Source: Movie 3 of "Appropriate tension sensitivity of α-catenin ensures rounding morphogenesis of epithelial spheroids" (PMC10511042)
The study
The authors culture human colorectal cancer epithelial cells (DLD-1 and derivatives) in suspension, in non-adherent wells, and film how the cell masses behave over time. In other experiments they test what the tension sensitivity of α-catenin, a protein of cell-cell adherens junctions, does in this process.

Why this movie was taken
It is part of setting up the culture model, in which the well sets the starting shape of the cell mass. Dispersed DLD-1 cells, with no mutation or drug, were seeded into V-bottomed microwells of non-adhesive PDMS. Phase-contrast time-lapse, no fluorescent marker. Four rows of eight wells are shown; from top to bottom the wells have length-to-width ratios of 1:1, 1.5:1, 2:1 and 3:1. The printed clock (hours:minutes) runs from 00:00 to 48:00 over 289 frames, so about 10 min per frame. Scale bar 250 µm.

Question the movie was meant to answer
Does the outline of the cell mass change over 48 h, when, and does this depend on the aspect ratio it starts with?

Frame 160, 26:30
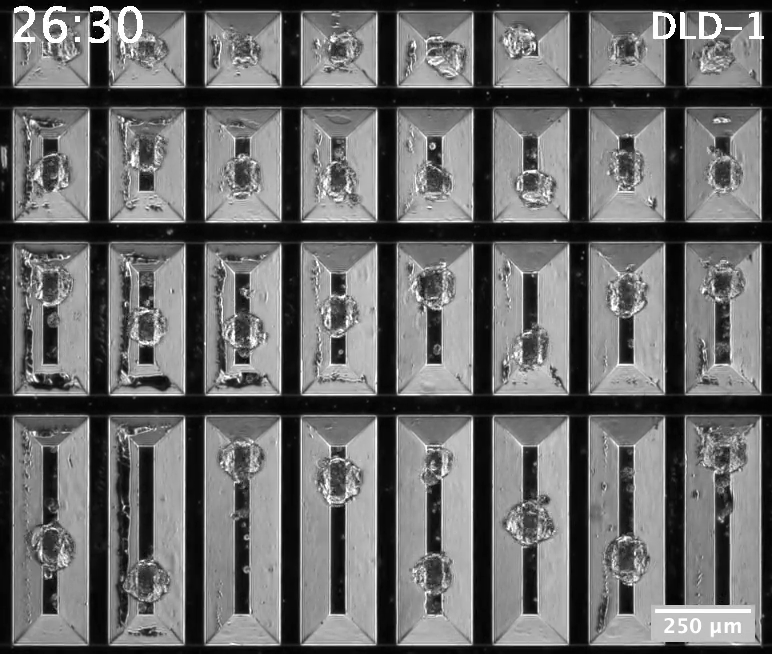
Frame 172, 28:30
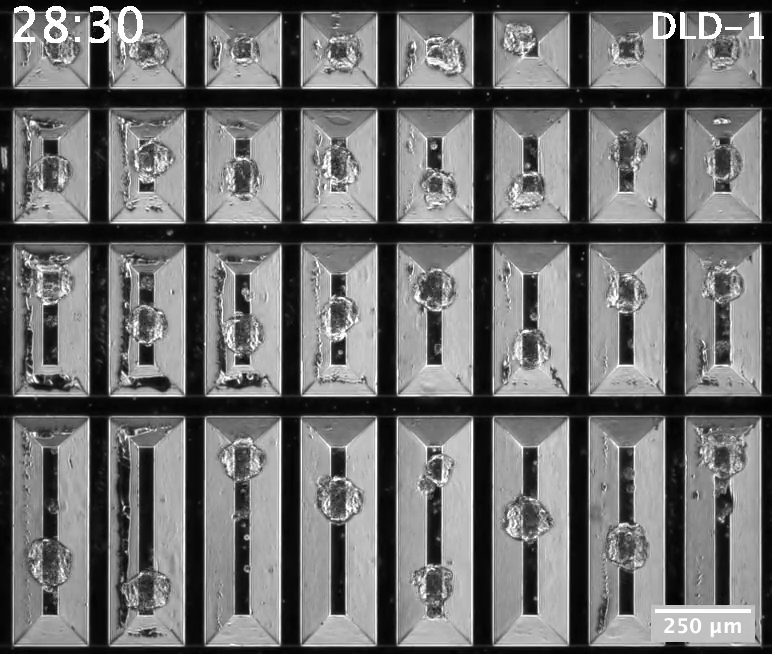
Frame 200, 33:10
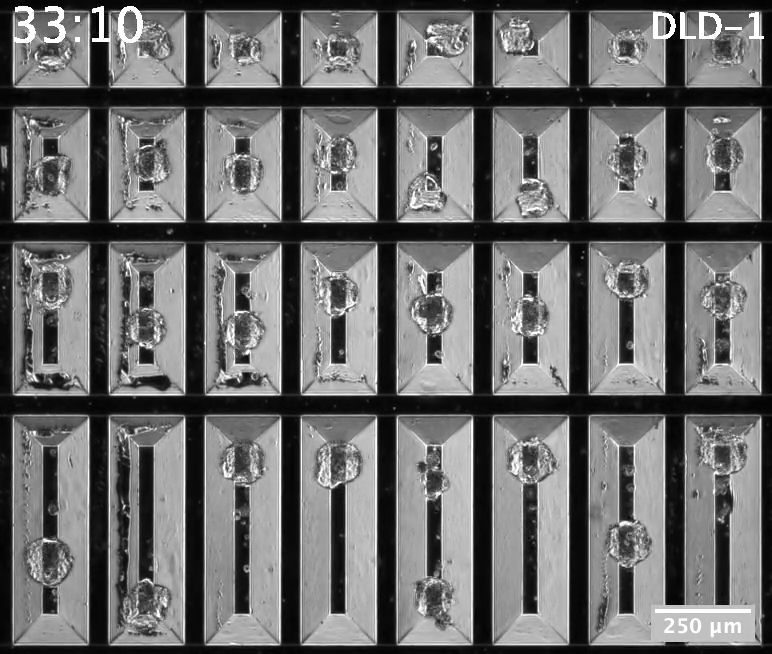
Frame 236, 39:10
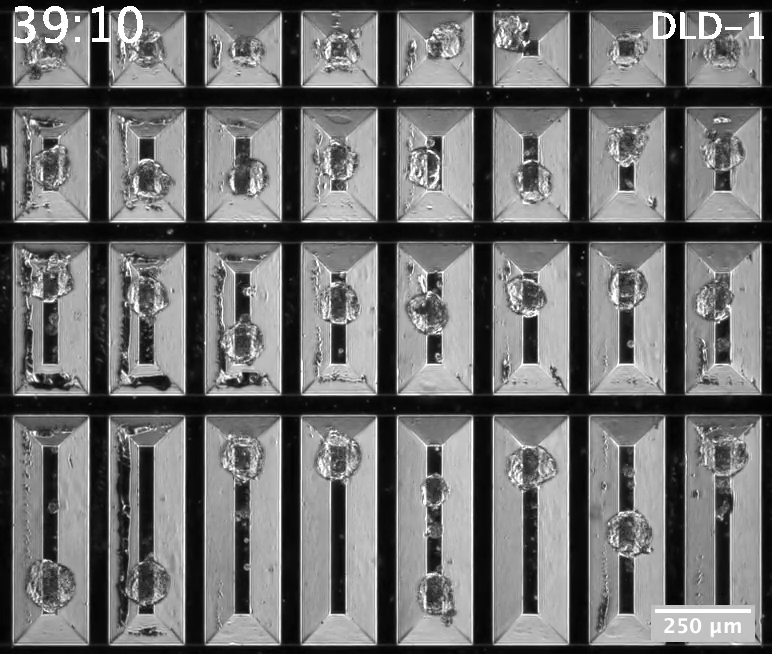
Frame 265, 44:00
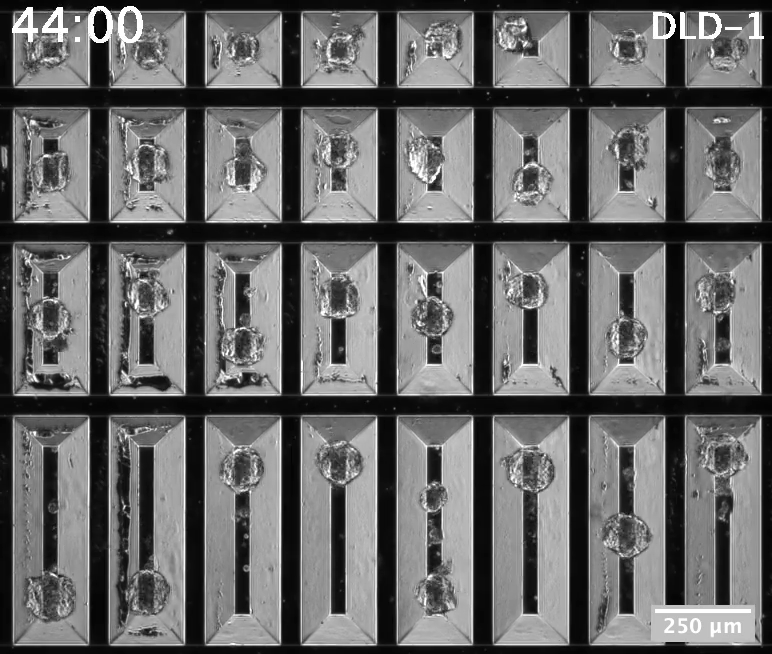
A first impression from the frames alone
Compact masses leave the floor and rest on slopes or end walls in a cluster of four adjacent wells. Seen: the fifth and then the sixth 1:1 mass move up their slopes from about 23:10-26:00 and stay there to 48:00. The two 1.5:1 masses in the same columns shift to the same end of their wells by about 30:10 and stay there for hours, and the fifth later lies on a side slope. Most 1:1 masses elsewhere stay over their floors. Inference: gravity should return a non-adherent body to the floor, so something holds it, such as locally failing anti-adhesive coating, protein or matrix laid down by the cells, cell traction, or a local flow. The late onset, a day after seeding, and the adjacency of the wells are not explained by the notes, which treat these masses as moving independently.

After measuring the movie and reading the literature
Three cell balls rest on non-stick well walls
In wells coated so that cells should not stick, 3 of 32 balls of colon-cancer cells moved off the floor after about a day and lay on a sloping wall for 18 hours or more; why they stay there was not tested, and the apparent cluster of four neighbouring wells is only weakly supported.

The decisive tests (side view, adhesion or matrix stain, beads or dead spheroids) do not exist for this movie, so the cause is untested. What follows is what can be seen.

Cell masses sit in steep-walled PDMS wells coated to stop attachment. A loose, dense ball should rest at the bottom. The first reader noticed four neighbouring masses that did not. Three of these, out of 32 wells, are strongly off-centre for 18 to 25 of the last 26 hours; caption-free square neighbours and the other 1.5:1 wells score under 2 hours. In the square row, the fifth mass leans right from about 20:30 and the sixth goes up and left at about 23:50-26:00. Below them, both 1.5:1 masses reach the lower end slope by about 31:30; the fifth later lies against the left wall, the sixth slides partly back and scores only 5 hours. Stage drift is too small to explain this.

The cluster of four is weak. Clustering is borderline (p about 0.05) in a group chosen after it was seen. Square wells 6 and 7 lean earlier, 1.5:1 well 3 visits an end slope at 16-20 h, and 2:1 wells 5 and 8 lean late. Neighbours move in different directions, which argues against flow or tilt. No 3:1 mass leans sideways.

Repetition is limited to mutant lines: two of three L344P masses in Movie 6, from about 12-18 h, and one of three 3RE masses in Movie 5, from about 36 h. None of nine DLD-1 or wild-type masses in Movies 4 and 7 does it in the frames viewed. Masses under cytochalasin D or jasplakinolide stay put but never compact, so they are no real control. Automatic tracking of the other movies failed and is not used.

The likeliest explanation is mundane: spheroids grip patches where the adsorbed poloxamer, rinsed before serum medium was added, no longer blocks attachment, and shift by their own movement. That a holding force is needed is inferred from the wall angle and an assumed density. Passive wedging remains possible where the mass still overlaps the floor.

The passages read in the source do not discuss this; its figure for this experiment, Fig. 2, shows masses over the trough. Fig. 3A shows the climbing 3RE mass at 48 h without comment, probably the mass in Movie 5. The closest paper opened describes spheroids drifting together in agarose wells, not up walls. The value here is a caution: "non-adherent" wells may not be fully so, and outlines of masses on slopes are seen from a different angle.

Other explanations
1. Shared flow, tilt or vibration: about 3%. Neighbours move in different directions at different times.
2. Passive wedging or a lobed shape that shifts the outline while the mass still touches the floor: about 20%. For: floor overlap in 1:1 well 5 and 1.5:1 wells 5 and 6. Against: 1:1 well 6, mostly off the floor for 25 h.
3. Something else or undetermined (including a growing or budding mass tipped out of a small floor): about 10%.
4. Drift, focus or splicing: about 2%.
Versions of the main explanation: (a) a regional coating defect under these four wells, perhaps one in four; for, clustering p about 0.05 and two adjacent wells in Movie 6; against, post hoc choice and leaning elsewhere. (b) protein or matrix laid down over a day, perhaps one in four; against, earlier leaning in 1:1 wells 6 and 7 and 1.5:1 well 3 and about 12 h in Movie 6.

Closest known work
PMC10419262 (passages opened): tumour spheroids drift and fuse in concave or sharp agarose wells, driving force unknown. Same: a spheroid translocates in a non-adhesive well. Differs: two generations approaching each other, not one mass resting on a steep wall. What is left as new is only that a single compact mass can rest for 18 h or more on a poloxamer-coated slope, 3 of 32 here. PMC10511042 (source, opened in part): pictures one such mutant mass in Fig. 3A without comment. PMC12844868, PMC11940411, PMC12729662 and PMC13248798 were seen only as search openings, not opened. Imperfect blocking by adsorbed poloxamer is general knowledge, not tested here. Six searches gave no report of this; that is a limited search.

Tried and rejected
Segmentation in a check and disc tracking in a check locked onto debris, captions and floor strips. A check tracks are used only for the top rows. Automatic tracking of other movies failed its positive control: it puts the third 3RE mass near the midline when it visibly lies to one side, and it gave scattered sideways values of up to about 59 um for blebbistatin wells. It is evidence neither for nor against, so absence in Movie 7 rests on eight frames viewed by eye. Loose 1-402 masses in Movie 5 also spill up walls and over rims; they are not compact and were not counted. Ideas rejected: common flow, a phenomenon limited to four wells, a fixed one-day delay.

